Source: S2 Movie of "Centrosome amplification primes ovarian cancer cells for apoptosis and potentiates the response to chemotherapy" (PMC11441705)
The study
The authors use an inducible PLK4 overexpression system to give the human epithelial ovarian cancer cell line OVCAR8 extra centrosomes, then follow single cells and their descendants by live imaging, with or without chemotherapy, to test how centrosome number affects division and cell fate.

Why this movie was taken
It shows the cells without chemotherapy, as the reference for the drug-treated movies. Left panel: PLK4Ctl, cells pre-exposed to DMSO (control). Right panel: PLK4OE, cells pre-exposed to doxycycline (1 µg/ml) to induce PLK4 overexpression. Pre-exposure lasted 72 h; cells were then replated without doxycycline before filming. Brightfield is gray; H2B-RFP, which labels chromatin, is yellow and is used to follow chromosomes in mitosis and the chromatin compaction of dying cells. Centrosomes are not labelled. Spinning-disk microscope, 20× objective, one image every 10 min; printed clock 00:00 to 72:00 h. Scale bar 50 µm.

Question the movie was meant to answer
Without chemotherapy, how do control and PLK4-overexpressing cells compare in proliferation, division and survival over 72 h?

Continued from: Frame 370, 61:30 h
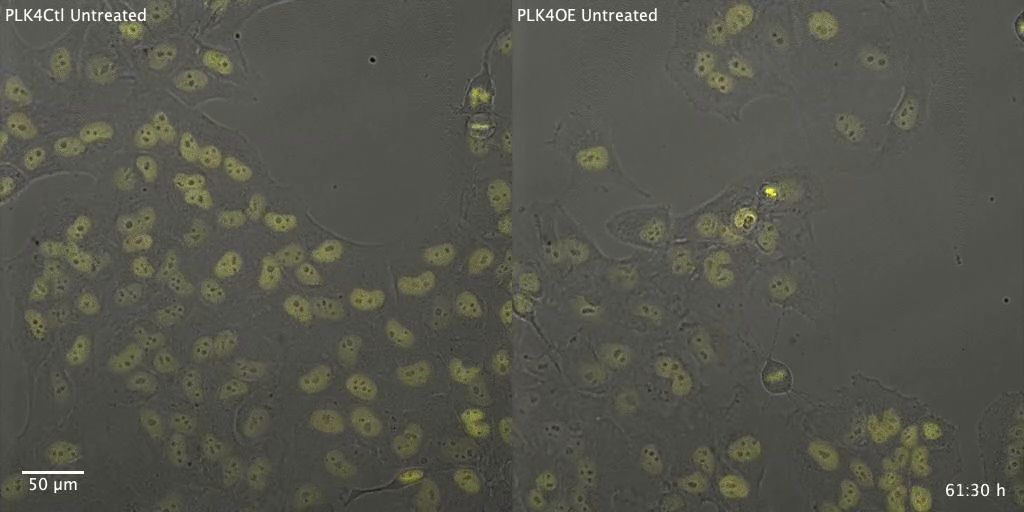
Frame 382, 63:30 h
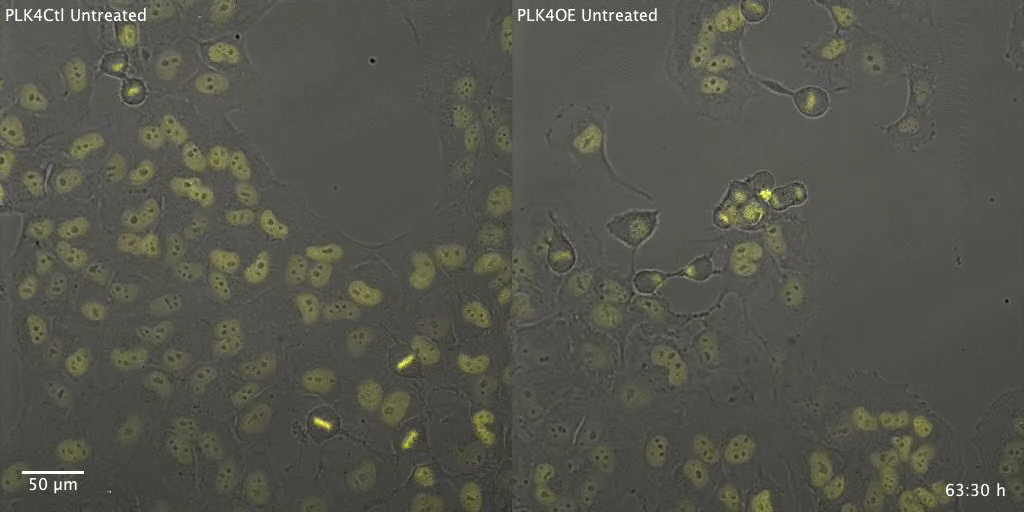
The PLK4OE population answers its first clear death with a flurry of successful divisions, so losing one cell has not halted its neighbours. The cell that held its plate gives two daughters that crawl apart by 62:10, so that hold was not an arrest. An upper cell goes from a straight plate at 62:30 to two parallel masses at 62:50, and a nearby one from plate at 62:50 to respreading daughters by 63:10. Beside the debris, another goes from condensed chromosomes to a plate to daughters still joined by a thin bridge, all within 40 minutes. Two-way splits again fit clustered or normal centrosomes.

The compact H2B-RFP mass never splits and lingers among rounded cells, strengthening apoptosis. Two rounded cells that touch this dying group, one on each side, each hold a straight plate from 63:00 and have both cleaved by 63:30, so contact with a corpse does not stop mitosis.

The held control plate also resolves into daughters. Another control divides by 63:30, while three deeper cells form straight plates within 20 minutes, again showing rapid spindle assembly.

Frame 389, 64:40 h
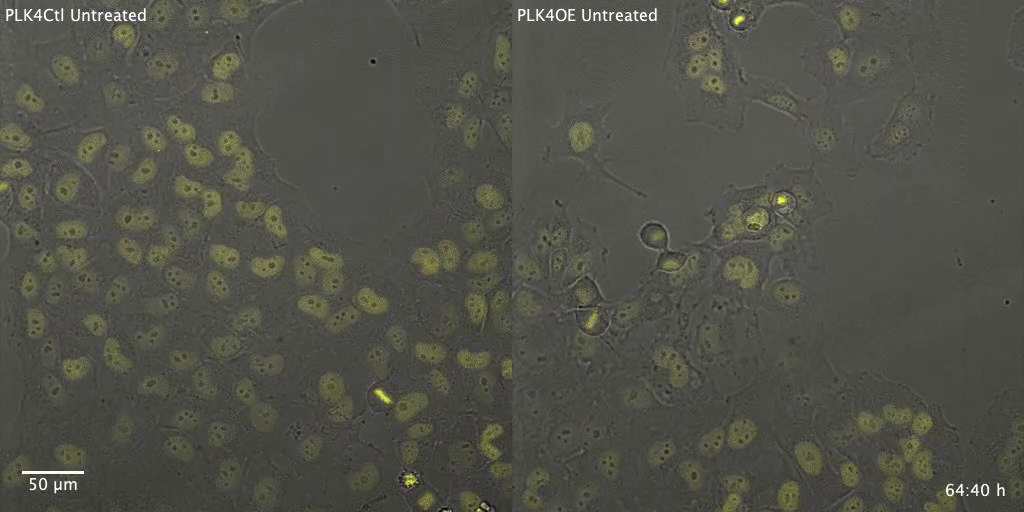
Both populations are still cycling through fast two-way divisions, and the controls now probably lose a cell too. The three deeper control plates split in turn between 63:40 and 64:00, and all their daughters have decondensed nuclei by 64:20. Beside them, an intact nucleus at 64:00 becomes a straight plate by 64:20, which is still unsplit at 64:40. Near the lower edge, another control nucleus breaks into bright clumps from 64:00 inside a shrunken, blebbed cell, so apoptosis is likelier than prometaphase; low-level death is not specific to PLK4OE.

PLK4OE plates also resolve: the upper and left cells cleave by 64:00 and respread, while a cell that rounded at 63:40 holds its plate from 63:50 to 64:20, then cleaves by 64:40. Clustered or normal centrosomes fit equally well.

The compact H2B-RFP mass stays unsplit in a small round body, supporting death, while surrounding cells flatten. The lobed nuclear pair persists.

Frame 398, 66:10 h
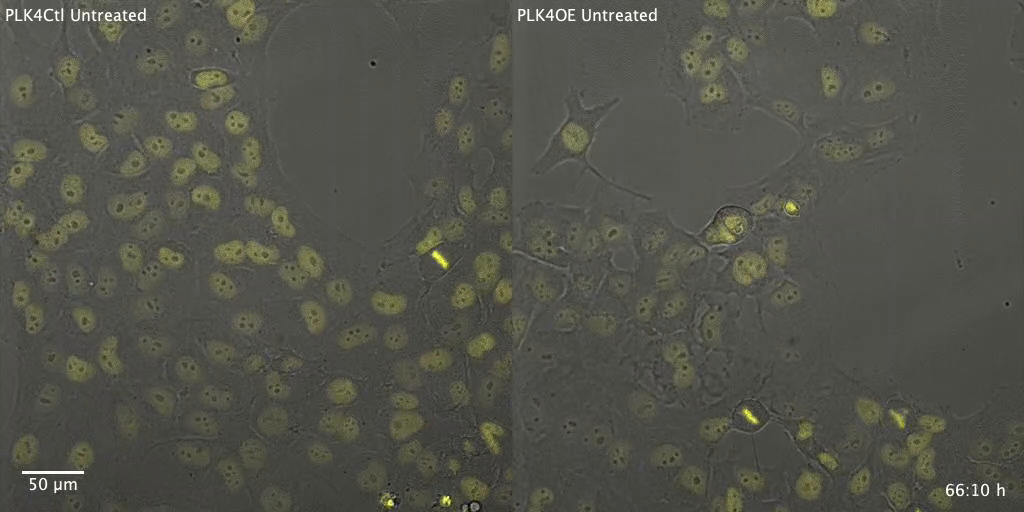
The PLK4OE cells divide quickly, but one shows a chromosome figure that could mean a multipolar spindle. In the lower right cluster, a cell's condensed chromatin is roughly triangular at 66:00 and Y-shaped at 66:10. Three poles pulled apart by unclustered extra centrosomes would give this shape, but so would prometaphase or a tilted plate, so its outcome must decide. A nearby cell condenses at 65:20, has a straight plate at 65:40 and two compact daughters by 66:00, while its neighbour holds a plate through 66:10. The left plate of 64:40 also resolves, and its daughters flatten into the group.

Controls keep the same pace: one goes from a chromosome ring at 65:20 to a plate at 65:40 and cleaved daughters by 66:00, and another forms a plate at the gap's margin.

The clumped control chromatin never aligns, supporting apoptosis, and a second fragmented body moves in beside it from the field's edge, so its death was not filmed. In PLK4OE, the compact mass persists, and the cell with H2B-RFP around a dark vesicle rounds up without a plate, perhaps stressed or carrying debris.

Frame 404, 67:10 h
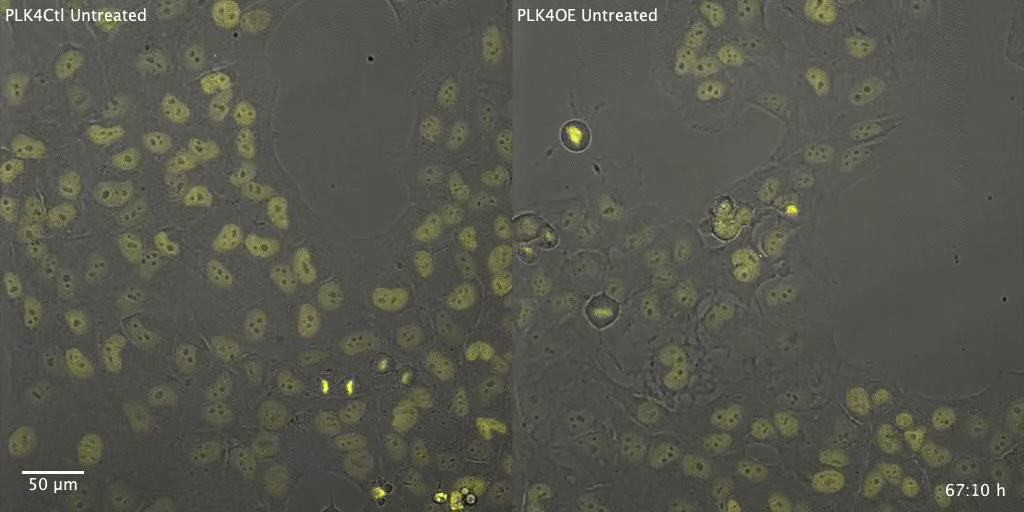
The Y-shaped PLK4OE chromosome figure does not become a multipolar division: it is a straight plate by 66:20, two parallel masses by 66:40 and two daughters afterwards. My multipolar reading is therefore weakened; it was probably prometaphase, or a transient multipolar spindle whose extra poles then clustered, as live imaging has shown in other cancer cells (PMC2719800). Its neighbour's plate separates by 66:20. At the field edge, a PLK4OE cell that rounded by 66:30 and seemed to hold a plate becomes part of a cluster of about three rounded bodies at 67:10. I can make out only two separated condensed masses among them, so two daughters beside a neighbour are likelier than three-way cleavage.

The large isolated PLK4OE cell rounds up by 66:40, leaving retraction fibres, and its broad chromosome mass is still unsplit at 67:10. The debris-bearing cell becomes lobulated with patchy H2B-RFP; it may be stressed or dying, though condensed chromatin at its margin at 66:30 could also belong to a crowded mitosis.

Controls remain bipolar: the gap-margin plate separates by 66:30 and its daughters respread, while two deeper plates hold for about half an hour, then split together by 67:10. The fragmented bodies at the lower edge now form a small cluster.

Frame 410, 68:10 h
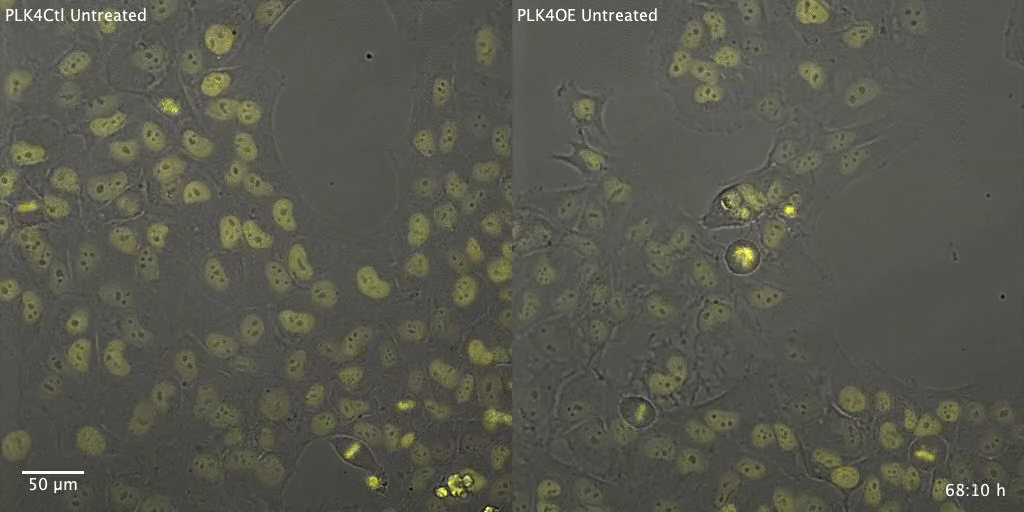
The isolated PLK4OE cell proves capable of two-way division: its broad chromosome mass at 67:10 has become two rounded daughters by 67:20, which extend long protrusions by 67:50. A second plate-bearing cell cleaves by 67:30 and its daughters flatten, while another holds a straight plate from 67:30 to 68:10. In the field-edge cluster, a cell beside the two fading daughter masses shows its own straight plate at 67:20 and 67:30, so the third body was probably this neighbour entering mitosis and three-way cleavage is not supported.

Below the debris, a PLK4OE cell with a lobed nucleus enters mitosis: its chromatin condenses by 67:50 and forms an irregular, star-like mass by 68:10. That could be prometaphase or a multipolar arrangement from unclustered centrosomes; its outcome will decide. The debris-bearing neighbour spreads again, keeping its vesicle beside several nuclear lobes or small nuclei, so it is not simply dying.

Controls remain fast and bipolar. One goes from condensing chromatin at 67:20 to a straight plate by 67:30 and separated masses by 68:00; another splits by 67:50. The apoptotic fragments persist.

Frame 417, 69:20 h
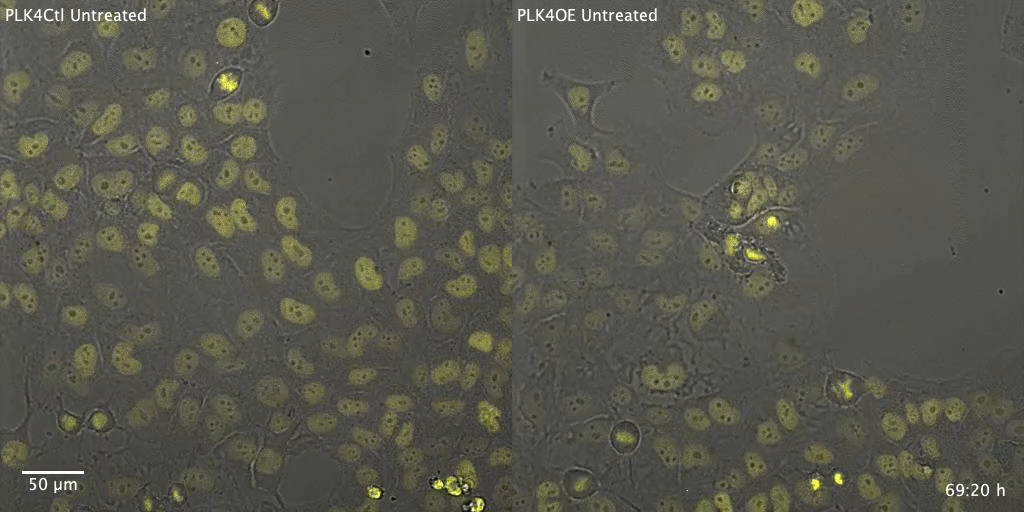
The star-like PLK4OE chromosome mass resolves into a two-way division, so that cell was probably in prometaphase, or briefly multipolar before its extra poles clustered. Its chromosomes form a straight plate by 68:30, look broader at 68:40 to 69:00, probably because the plate turns, and separate into two compact masses by 69:10. The daughters' ruffled, blebbing edges at 69:20 fit cells respreading after cleavage.

A control nucleus passes from intact at 69:00 to an equally irregular, star-like mass at 69:20, so this shape alone does not indicate extra centrosomes. I would therefore not yet call the new V-shaped chromatin in a rounded PLK4OE cell at the gap's margin multipolar.

Elsewhere both populations remain bipolar: one control goes from clumped chromosomes at 68:10 to cleaving daughters by 68:40 and decondensed nuclei by 69:00, while a PLK4OE cell condenses at 68:20, aligns by 68:40 and separates by 69:20. The compact PLK4OE mass persists. The control corpses gain another bright fragmented body, which comes in from the field's lower edge by 68:40; its collapse is not seen, but death is at least as visible in the controls here as in PLK4OE.

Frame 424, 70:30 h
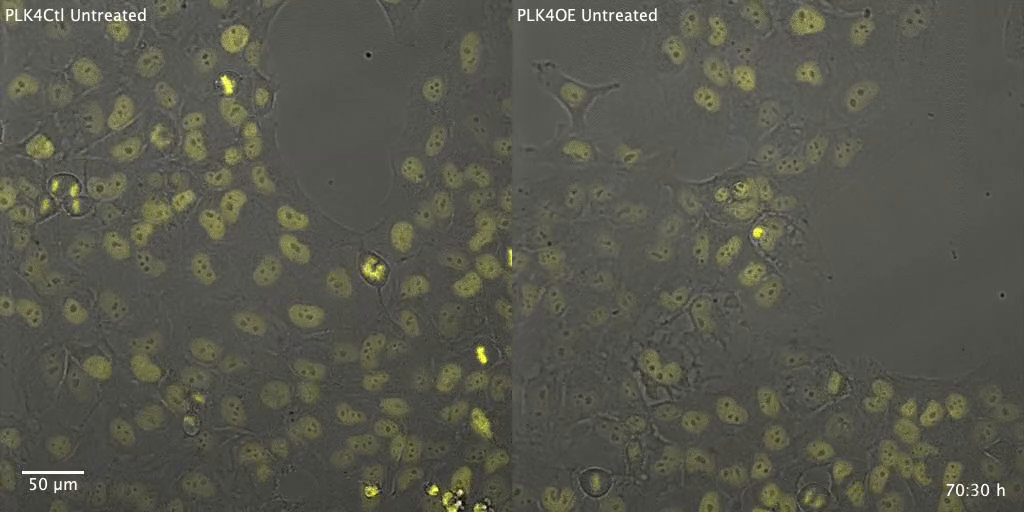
The V-shaped PLK4OE chromatin proves not to be a lasting multipolar figure: it forms a straight plate by 69:30, gives two separated daughters by 70:00, and these flatten as their chromatin decondenses. The shape was therefore probably prometaphase, though brief multipolarity before extra poles clustered remains possible. A lower PLK4OE plate also resolves into two cells by 70:00, and another cell aligns by 70:00 and reaches anaphase at 70:30.

Delay occurs in both populations. One PLK4OE plate near the lower edge stays unsplit from 69:20 to 70:30, while the star-like control cell forms an uneven plate that also has not split by 70:30. Late chromosome attachment could keep the spindle checkpoint active in either, so delay alone cannot reveal centrosome number.

Two neighbouring controls hold plates together at 70:00 and separate chromosomes within ten minutes of each other, probably as synchronous sisters. Controls at the gap's edge divide quickly, and another enters mitosis there by 70:20. The PLK4OE lobed nuclear pair and compact dead mass persist.

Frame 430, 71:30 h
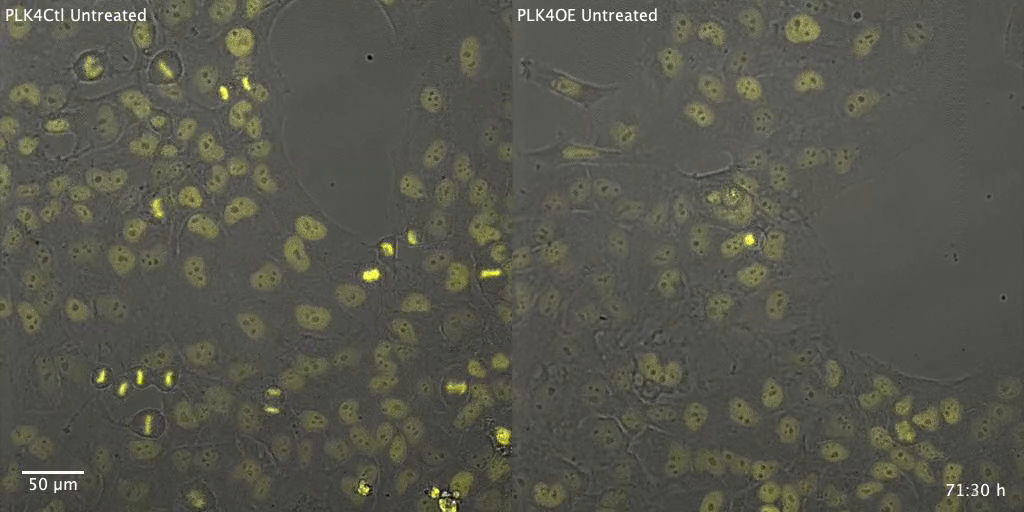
The control sheet is in another burst of bipolar division, while the PLK4OE cells finish theirs and return to interphase. At the lower left of the control sheet, two neighbouring cells go from intact nuclei at 70:30 to condensed chromosomes by 71:00 and straight plates by 71:10, and both split by 71:30. Another control takes the same path from 70:30 to decondensing daughters by 71:20.

The plate that formed unevenly from the star-like control mass finally separates at 71:30, so its long hold was delay rather than failure. At the gap's edge, two neighbours align by about 71:00, but one reaches anaphase at 71:20 while the other is still unsplit at 71:30: cells satisfy the checkpoint individually.

The delayed PLK4OE plate likewise gives two daughters by 70:40 that soon flatten, again compatible with clustered or normal centrosomes. I see no clear PLK4OE mitosis at 71:30, which probably reflects timing in a sparser field rather than arrest. The lobed nuclear pair, the compact dead mass and the control apoptotic fragments persist, and at 71:30 a new intensely bright, clumped body appears at the controls' right edge, probably another dying cell moving in.

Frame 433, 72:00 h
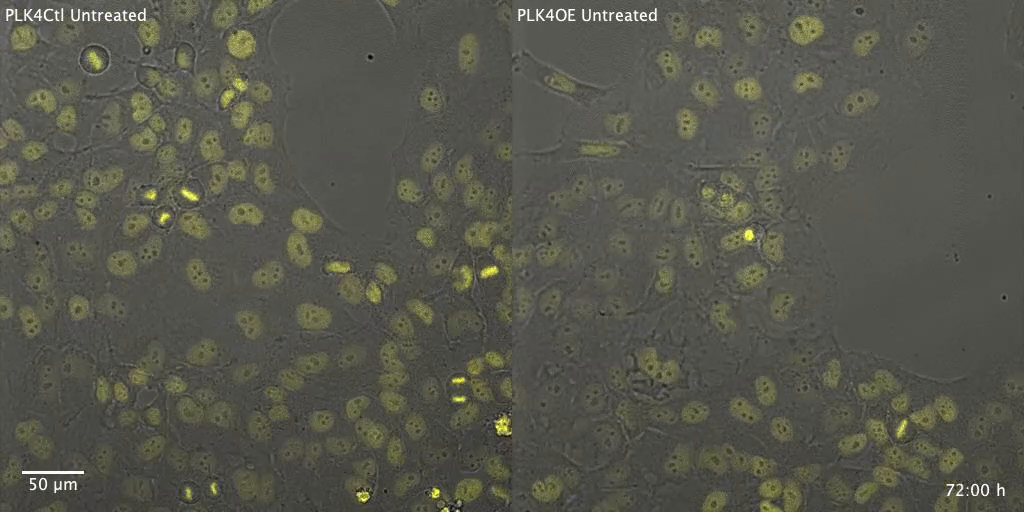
The control sheet ends the movie still dividing in two. At the gap's edge, the plate still unsplit at 71:30 separates by 71:40, and its daughters are decondensing by 72:00. Near the right margin, an uneven plate tightens by 71:50 and reaches anaphase ten minutes later, as expected once the last chromosomes attach and the checkpoint is satisfied. The two lower-left pairs rebuild nuclei within 20 minutes.

One PLK4OE cell in the lower cluster condenses its chromatin by 71:40 and holds a straight plate from 71:50, supporting timing rather than arrest; its outcome is unseen. The lobed pair, undivided since about 20:00 and now with more than twice its early nuclear area, the debris-bearing cell and the dead masses persist.

Over 72 h both populations multiply about tenfold, from about 13 to 150 nuclei in the controls and from about 10 to 100 in PLK4OE, close to one doubling per 21 h in each. PLK4OE cover stays sparser mainly because its field began with fewer cells and divided later at first; it does not fall further behind after 45:00. Death is rare and division mostly two-way. I saw no confirmed multipolar division, though the plate-less mitosis of 22:50 was abnormal. Extra centrosomes, if retained, are evidently compatible with proliferation, probably through clustering.

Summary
OVCAR8 cells proliferate by condensing their chromatin, aligning it on a spindle, splitting it between daughters and respreading. Excess PLK4 should add centrosomes that threaten two-way splitting, but cells can cluster them into two poles. The fields begin with about 13 control and 10 PLK4OE cells, nearly all in interphase. Controls divide in a burst by 18:00, PLK4OE cells by 27:00. By 45:00 the controls form a nearly continuous sheet of about 56 nuclei against 36, yet by 72:00 both have grown about tenfold, to roughly 150 and 100. Both often pass from plate to separated daughters within an hour. Some plates hold longer in both populations, but those followed through eventually split. One PLK4OE mitosis (21:20–22:50) never shows a plate and ends in violent blebbing; irregular figures at 66:10, 68:10 and 69:20 resolve into two-way divisions. Death is rare: a control nucleus fragments at 19:20, a PLK4OE nucleus collapses at 60:00–60:20, control chromatin clumps near 64:00, and more fragmented control bodies drift in from the field edge later.

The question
The movie answers largely for these two fields. Both populations proliferate at about one doubling per 21 h, divide mainly in two and rarely die without drug: compare 00:00, 45:00 and 72:00 for growth, 66:10–67:10 for a Y-shaped PLK4OE figure resolving in two, and 61:30 and 64:40 for deaths. PLK4OE cells stay sparser, but they started fewer and divided later at first, and keep pace after 45:00, so slower expansion is not shown; migration across field edges and a single field each limit the comparison. Apparent binucleate PLK4OE cells mostly prove to be tight sisters, each later dividing on its own (44:00–46:10). I confirmed no multipolar division; the edge cluster at 67:10 was probably two daughters beside a neighbour. Centrosomes are unlabelled, so clustering cannot be distinguished from normal centrosome number.

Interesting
1. The PLK4OE cell that skips the plate at 21:20–22:50 founds a troubled, brightly labelled family: a multilobed blebbing cell, then one descendant that stays rounded from 50:20 and dies near 60:20, and another that divides beside debris and probably engulfs it. Missegregation through unclustered poles could explain this, as could chance damage. I am sure of the death and fairly sure of the kinship. Centrin and tubulin imaging with lineage tracking would test the cause.

2. A PLK4OE daughter born near 20:00 with a lobed or double nucleus never divides again in 52 h, while its nucleus more than doubles in area. It may have left the cycle or be replicating DNA without dividing. The lack of mitosis is clear, the reason is not. FUCCI and DNA-content measurement would separate these.

3. Irregular chromosome figures become straight plates in PLK4OE cells, and a star-like control mass at 69:20 also aligns before splitting at 71:30. This could be ordinary prometaphase or, in PLK4OE, brief multipolarity before clustering, as seen in other cancer cells (PMC2719800). I am confident of the outcome, not the cause. Live centrosome labels, with and without inhibition of the clustering motor KIFC1 (HSET), would decide.

